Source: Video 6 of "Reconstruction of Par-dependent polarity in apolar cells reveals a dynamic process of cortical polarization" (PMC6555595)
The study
S2 cells are normally non-polarized and keep the Par proteins (Par3, Par6, aPKC) in the cytoplasm. The authors raise Par3 levels in these cultured cells so that the Par complex gathers at the cell cortex in patches they call Par-islands, and study how these assemble and behave.

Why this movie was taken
It is part of the tests of the actin cytoskeleton. One S2 cell carries myc-Par3-mKate2 (copper-inducible promoter), Par6-GFP and aPKC (both actin promoter). Par3 was induced for about 8 h, then the actin inhibitor Latrunculin B was added (listed at 1 µM). The single greyscale panel shows Par6-GFP, the live marker for the Par complex; bright patches at the start are Par-islands, and fainter ones face the bottom of the dish. Live spinning-disk confocal, 1 µm z-steps, shown as a 3D time-lapse. The printed clock runs from -6 to 267 min; zero is probably drug addition, but the caption says 3 min after addition, so this is unsure. No scale bar is visible.

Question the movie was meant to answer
Does disrupting actin affect the Par-islands or the cell surface, and if so how and when?

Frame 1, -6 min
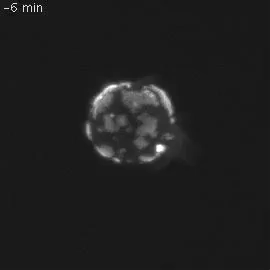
The Par complex in this S2 cell has already left its usual cytoplasmic state and assembled into separate cortical islands, before any expected effect of actin loss. From other work, Par3 oligomerizes and binds membrane phospholipids, while Par6 and aPKC, bound to each other, dock onto Par3. Raising Par3 for about 8 h probably pushes it past the level needed to form a cortical scaffold, which then recruits Par6-GFP.

Par6-GFP forms thick curved plates around the cell's edge and fainter, irregular, lobed patches on the surface facing the dish. Between them the cortex is nearly dark and there is little diffuse signal, so much of the visible Par6 is concentrated in islands with distinct borders. One compact, very bright focus near the margin may be a dense clump of complex or a folded island; this frame cannot tell. The faint haze beside it could be a thin protrusion or a neighbouring cell.

The cell is rounded, and the islands follow its curved surface. Beneath the membrane, cortical actin normally supplies tension and can hold or move membrane-associated proteins. Latrunculin B sequesters actin monomers, so filaments shrink as they turn over. The test is whether the islands depend on that support for their shape, spacing or cortical attachment, or hold together through Par-protein interactions alone.

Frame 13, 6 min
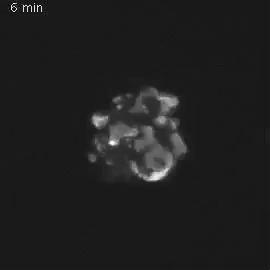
The cell loses its smooth, rounded surface between 0 and 6 min, probably because Latrunculin B is depleting cortical actin. Up to 0 min the cell moves a quarter to a third of its width every 3 min and briefly elongates, but long Par6-GFP plates still follow a continuous contour. By 3 min islands arch over separate bulges, and by 6 min the outline is lobed, with a strongly curved cap on one large bulge and compact clumps elsewhere.

The haze swings round the body together with the bright focus until 3 min, as if the whole cell turns, and has almost gone by 6 min. It is probably the cell's own thin ruffling sheet, because an untreated cell in this study carries similar dim, island-free sheets around a body that stays smooth. Its loss is a second early sign that actin is failing.

Weakened membrane support probably lets internal pressure push the surface out, as in blebbing, and remaining myosin could add to this by contracting the failing cortex. Drug timing fits, though the zero point is unsure.

Par6 stays in distinct patches without an obvious diffuse rise, so the complex survives this early deformation. Because the cell turns, islands cannot be matched one to one, so splitting and folding remain possible.

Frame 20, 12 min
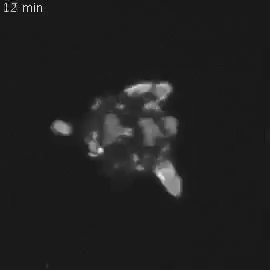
The cell moves from rounded bulging to directed outgrowth. The large bulge capped by a Par-island narrows to a point by 9 min, then becomes a blunt finger by 12 min, with Par6 still covering it. On the opposite flank, a compact island lies just off the cell body, across a gap of roughly a tenth of the body's width. It probably came from the margin and rides on a protrusion whose unlabelled membrane is invisible, though a detached fragment is possible.

Internal pressure alone tends to make round blebs, so the narrow shape suggests another force. In other work, S2 cells form processes when Latrunculin B or cytochalasin D impairs their actin network, and microtubule ends sit at the growing tips as expected if the motor kinesin-1 pushes them out (PMC4739764). Sliding or growing microtubules are therefore probably pushing here once the cortex no longer resists. A stiff Par scaffold buckling or curling the membrane is an alternative.

Meanwhile two broad, lobed islands on the dish-facing surface stay assembled, with dark cortex between them. Actin loss is therefore changing where the membrane carries islands faster than it dissolves the Par complex.

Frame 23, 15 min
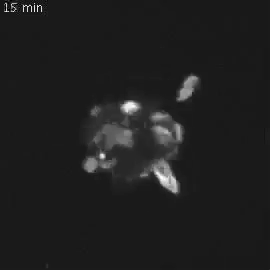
Protrusions now seem to extend and withdraw within minutes, carrying Par-islands with them. The long plate that arched over one side at 12 min is gone. A compact, very bright island now sits close to the cell body there, and a two-lobed island lies well outside the cell nearby. The plate probably broke or was pulled apart, with one piece carried out on a protrusion whose unlabelled membrane is invisible. The other piece probably folded or bunched up, since packing the same Par6 into less area would brighten it without new recruitment.

On the opposite flank, the outlying island has vanished and a rounded one now abuts the margin. If they are the same, its protrusion retracted, which argues against a detached fragment, but a 3-min gap prevents certain matching.

The Par6-coated finger persists and tapers, with brighter edges, as expected of a sheet wrapped around a process. Microtubule pushing remains plausible but untested here. Dish-facing islands change outline yet stay distinct, so the complex still holds together.

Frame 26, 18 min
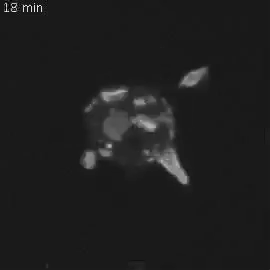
The cell now holds its protrusions rather than rapidly remaking them, while the Par-islands on them change shape. The tapered finger stays about as long and keeps its Par6 coat, with strands of Par6-GFP fanning into the body at its base, as if islands there are being drawn into its neck. Something inside must still be bracing it, probably microtubules, since a pressure-driven bleb would tend to round up.

The outlying island changes from two lobes to a spindle and shifts in roughly the same direction as the cell. This fits a sheet stretched along an unlabelled process, although drift of the whole field could also move both.

The very bright island beside the body is probably now the longer, dimmer plate with one bright edge, which supports reversible folding over new recruitment. One dish-facing island becomes more compact and smoother in outline. Par-islands therefore look deformable yet cohesive, with no obvious release of Par6 into the cytoplasm.

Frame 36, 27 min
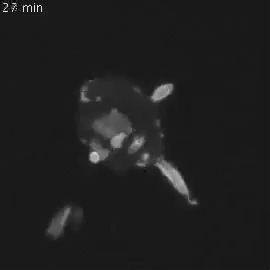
The cell lengthens one protrusion and draws another in, moving Par-islands with the membrane. The spindle-shaped island closes its gap to the body between 18 and 21 min and then stays against it, while the body hardly shifts. Its process probably retracted, so drift of the whole field, allowed earlier, is now unlikely.

The finger keeps growing. By 27 min its broad Par6 fan has narrowed into a sleeve extending farther out and ending in a thin, bent tip. Growing or sliding microtubules could stretch the sheet this way, though they are not labelled.

A distant island appears at 24 min and is gone by 27 min, when another lies beyond the opposite flank. Fast, long unlabelled processes could explain both, as could loose fragments or neighbouring cells.

The large plate on the upper margin disappears by 24 min, leaving mostly small islands there, but its fate is unclear. A bright round island with a brighter rim suggests Par6 wrapping a bud or process. The main dish-facing island bends into a crescent, then broadens again, still cohesive.

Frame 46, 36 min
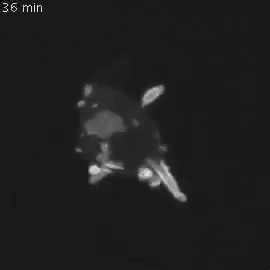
The cell reels in a far-flung Par-island over about 9 min. The island that lay about half a cell width off the body at 27 min swings sideways and closes most of that gap by 30, reaches the edge of the body at 33, and by 36 has probably joined the clump around the bright round island. Stepwise return favours a retracting process over the loose fragment or neighbour allowed earlier, though its membrane is unseen.

Islands also gather near the protrusions. A compact, very bright one beside the main dish-facing island at 30 min probably moves to the finger's base by 36, leaving the nearby surface almost bare. Without a firm cortex, membrane flow or tension toward the processes could drag islands there. The finger has stopped lengthening; its thin tip becomes blunt, and Par6 strands now reach back over the body.

A faint cone opposite these clumps, seen from 30 min, suggests a new process with little Par6. The main dish-facing island and the spindle persist, so the Par scaffold still coheres while its membrane is remodelled.

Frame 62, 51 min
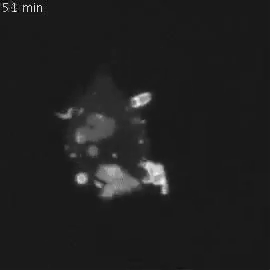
The cell loses its longest protrusion. The Par6-coated finger holds its length until 42 min, shortens sharply by 45, and by 51 is a bright, angular clump with a short spur. Its internal brace, probably microtubules, seems to have failed or withdrawn, and the Par sheet crumpled with the shrinking membrane rather than dispersing. The brightening needs only packing, not new recruitment.

Islands beside the finger's base rearrange just as fast. They form an arched chain at 42 min, separate rods at 45, and a broad, dimmer sheet by 51. Rolled or edge-on sheets probably opened out and joined, though overlap in the 3D view could mimic fusion.

The main dish-facing island, compact until 42 min, becomes lobed with a small dark gap, perhaps from local tension or loss of complex. The spindle shortens into a capsule with a bright rim, as if Par6 wraps a stubby process. The opposite faint cone sharpens, still poor in Par6, so protrusion does not require a Par coat.

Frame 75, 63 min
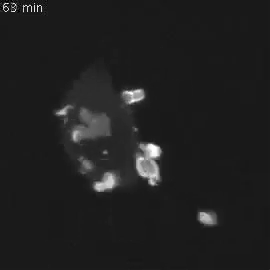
The cell throws out a new long process and sweeps it around one end of the body, carrying a Par-island at or near its tip. The broad sheet there at 51 min is gone by 54, replaced by bright curled pieces on the body and a dimmer island well outside it. At 57 min the faintly labelled body tapers into a stalk toward that island, the clearest sign yet that such outliers are attached. By 63 it has probably swung across to lie about half a body width off the far flank, travelling most of a body width in the last 3 min. Microtubules bending or sliding inside could drive this, but they are unlabelled.

The sheet probably tore and rolled up, so the broad form was transient, and the bright pieces need only packing. The crumpled clump opens into a bright-rimmed oval, as if Par6 coats a swelling bud, and by 63 min another bright island abuts it.

The main dish-facing island changes more slowly: its gap opens into a notch, yet it coheres. The opposite cone widens, still without islands.

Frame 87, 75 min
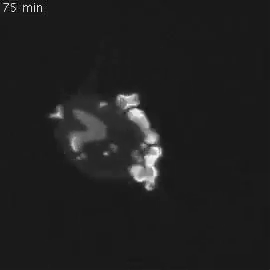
The cell pulls its processes back in, rounds up and gathers most of its bright Par-islands along one flank. The far island probably swings in to just off the body by 66 min, and a faint cone now encloses it, which is better evidence that it rides on a process. The island has left that cone by 72 min, and the cone dwindles to a thread by 75. The opposite faint cone thins too, then largely collapses between 72 and 75 min, leaving a faint thread. Their internal braces, probably microtubules, seem to have withdrawn.

Islands at the end of the body shift toward the bright-rimmed bud from 66 min and have probably joined the clump there by 75. In the last 3 min, a plate and a smaller island fill the nearly bare margin between this clump and the capsule, making a chain. The dish-facing island barely moves, so whole-cell rolling is unlikely; membrane flow or retracting processes probably dragged the islands. Narrow dark seams show that neighbours can meet without fully merging.

The dish-facing island's notch deepens into a smooth V, probably because dish contact limits how fast that membrane reshapes.

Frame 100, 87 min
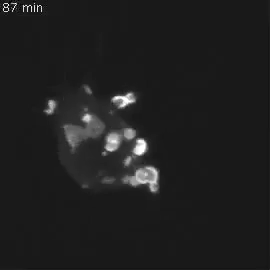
The chain of Par-islands comes apart almost as soon as it formed. By 78 min the long plate on that flank is gone and a rounded island lies over the body, with dark cortex between it and its neighbours. The islands had therefore gathered without fusing. Through 87 min the rounded islands move on and off the margin every few minutes, probably because their Par6 sheets cap mobile buds or processes, some rising away from the dish. The bright-rimmed bud and its small knob hold their place.

The dish-facing V stays nearly unchanged until 81 min, then one arm broadens by 84 and the other shortens by 87, leaving a very bright focus near its lost end. That arm probably peeled up or folded, though an island crossing over it is possible. Dish contact therefore slows reshaping but does not prevent it.

Beside it, the body regrows a pointed cone carrying a small island, and the opposite side becomes angular. Outgrowth has resumed, probably driven by microtubules, while Par6 remains in islands.

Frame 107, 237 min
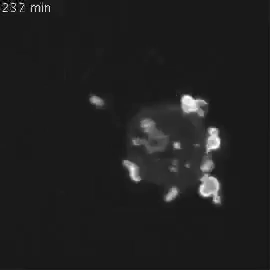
The Par complex still holds together after about four hours, so its islands probably do not need an intact actin cortex to persist. Before the clock jumps from 90 to 237 min, remodelling is still fast: within 3 min a bright island shifts against the rimmed bud, and another slides beside the dish-facing V, whose arms narrow.

By 237 min the body is rounder and its pointed cone is gone, with most bright islands at its margin. One island still lies far out, with a faint trace toward the body, suggesting an attached process. The rounding could be a pause like that at 75 min, or partial actin recovery, since Latrunculin B can lose activity in serum.

The rimmed bud with its knob and the bright island in the capsule's place keep almost the same spacing across the gap, so both have probably survived, perhaps held by the dish. Most of the cell's apparent shift is shared by this pair and is probably a reframed field rather than migration; relative to the pair, the body moves only slightly. The dish-facing Par6 is now a branched island with a small hole, perhaps the remodelled V.

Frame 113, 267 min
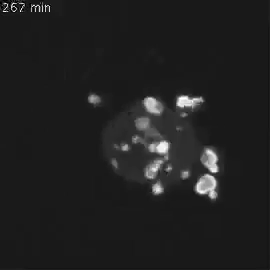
The cell body shifts by about a tenth of its width toward its far-lying island while several Par-islands stay almost in place, so body and island-bearing membrane move partly independently. The far island, rimmed bud and nearer lobe of the branched dish-facing island barely move as the body slides past them, leaving the bud farther outside its edge. This rules out drift of the whole field. Dish contact probably pins some membrane, while internal pressure or microtubules displace the poorly supported body.

The bright clump in the capsule's place splits by 252 min; by 267 one piece has travelled with the body and the other has stayed. The island nearest the bud compacts to a very bright spot, then probably moves closer and reopens as a rimmed oval, consistent with reversible folding, though 15-min steps leave identities uncertain. The dish-facing hole is no longer distinct; a bright island probably crosses over it, or its sheet has folded.

The cell is calmer than in the first hour. Its body stays round, no new long process appears, and the far island shifts only slightly in 30 min, whereas outliers earlier crossed much of a cell width in 3 min. Process outgrowth has probably slowed, through drug loss, partial actin recovery or declining microtubule activity, although brief outgrowths could fall between these three time points. Par6 islands remain cohesive to the end.

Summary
Overexpressed Par3 probably forms a membrane-bound scaffold that recruits Par6-GFP into cortical islands, while cortical actin normally supports the membrane beneath. At -6 min the cell is round, its islands lie as curved plates that follow the surface, and a dim haze beside it is probably its own ruffling sheet. Between 0 and 6 min the surface bulges and the haze almost vanishes, probably because actin fails and internal pressure pushes the membrane out. From 9 min the cell extends fingers and other processes, likely driven by microtubules, which are not labelled; in other work S2 cells form such processes when actin is disrupted (PMC4739764). Par-islands ride on these processes, stretching, folding, parting and regrouping. A Par6-coated finger lasts until about 42 min, then crumples by 51. A far island swings around the cell near 54–66 min. By 75 min the processes withdraw and islands line one flank, but this chain breaks up by 78 and outgrowth resumes by 87. After the 90–237 min gap the body is rounder and calmer. Compact and rimmed islands remain and still rearrange through 267 min as the body shifts past some of them, but no new long process is seen.

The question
The movie answers partly. The surface changes strongly and early: smooth at -6 min, lobed by 6 min, with processes by 9–15 min and repeated remodelling afterwards (36 and 75 min), slowing late (237–267 min). The islands are displaced and deformed from plates into sleeves, clumps and rimmed ovals, yet Par6 stays concentrated in them to 267 min. Their persistence therefore probably does not need an intact actin cortex, although their shape and placement do. An untreated cell in the study's Video 3 supports this reading: for 16 min its islands shift but stay on a smooth body, and only dim, island-free ruffles extend from it. This cannot show whether assembly needs actin, because the islands formed before the drug. Actin is unlabelled, there is no matched vehicle control, only one treated cell is shown, the drug may weaken over hours, and the uncertain zero leaves onset timing open by about 3 min.

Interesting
1. Late islands often have bright rims (75 and 267 min), as if Par6 sheets wrap buds. The scaffold might stabilize or bend membrane, or merely coat it. That they are wrapped is moderately likely; that they bend membrane is speculative. Test with a membrane dye, electron microscopy, and purified Par proteins on vesicles.

2. The main dish-facing island reshapes more slowly than free-surface islands until about 81 min, the rimmed bud and capsule keep their spacing, and the body later slides past several islands. Adhesion may pin membrane locally. In fly neuroblasts, by contrast, Par patches stop moving when actin is lost (PMC6524966), so movement here probably comes from the remodelled membrane. Moderate confidence, since the 3D view can hide motion. Test by comparing adhesive and non-adhesive dishes while tracking a membrane marker.

3. Islands look about 30% brighter at 267 min than at -6 min, while the body between them dips near 20–30 min and returns to about its starting level. Continued Par3 and Par6-GFP production may feed the islands without leakage into the cytoplasm, or folding may pack them. Low confidence, because the 3D view and display scaling could mimic this. Test by measuring cytoplasmic and island Par6 in raw stacks against untreated cells, with photobleaching to measure exchange.

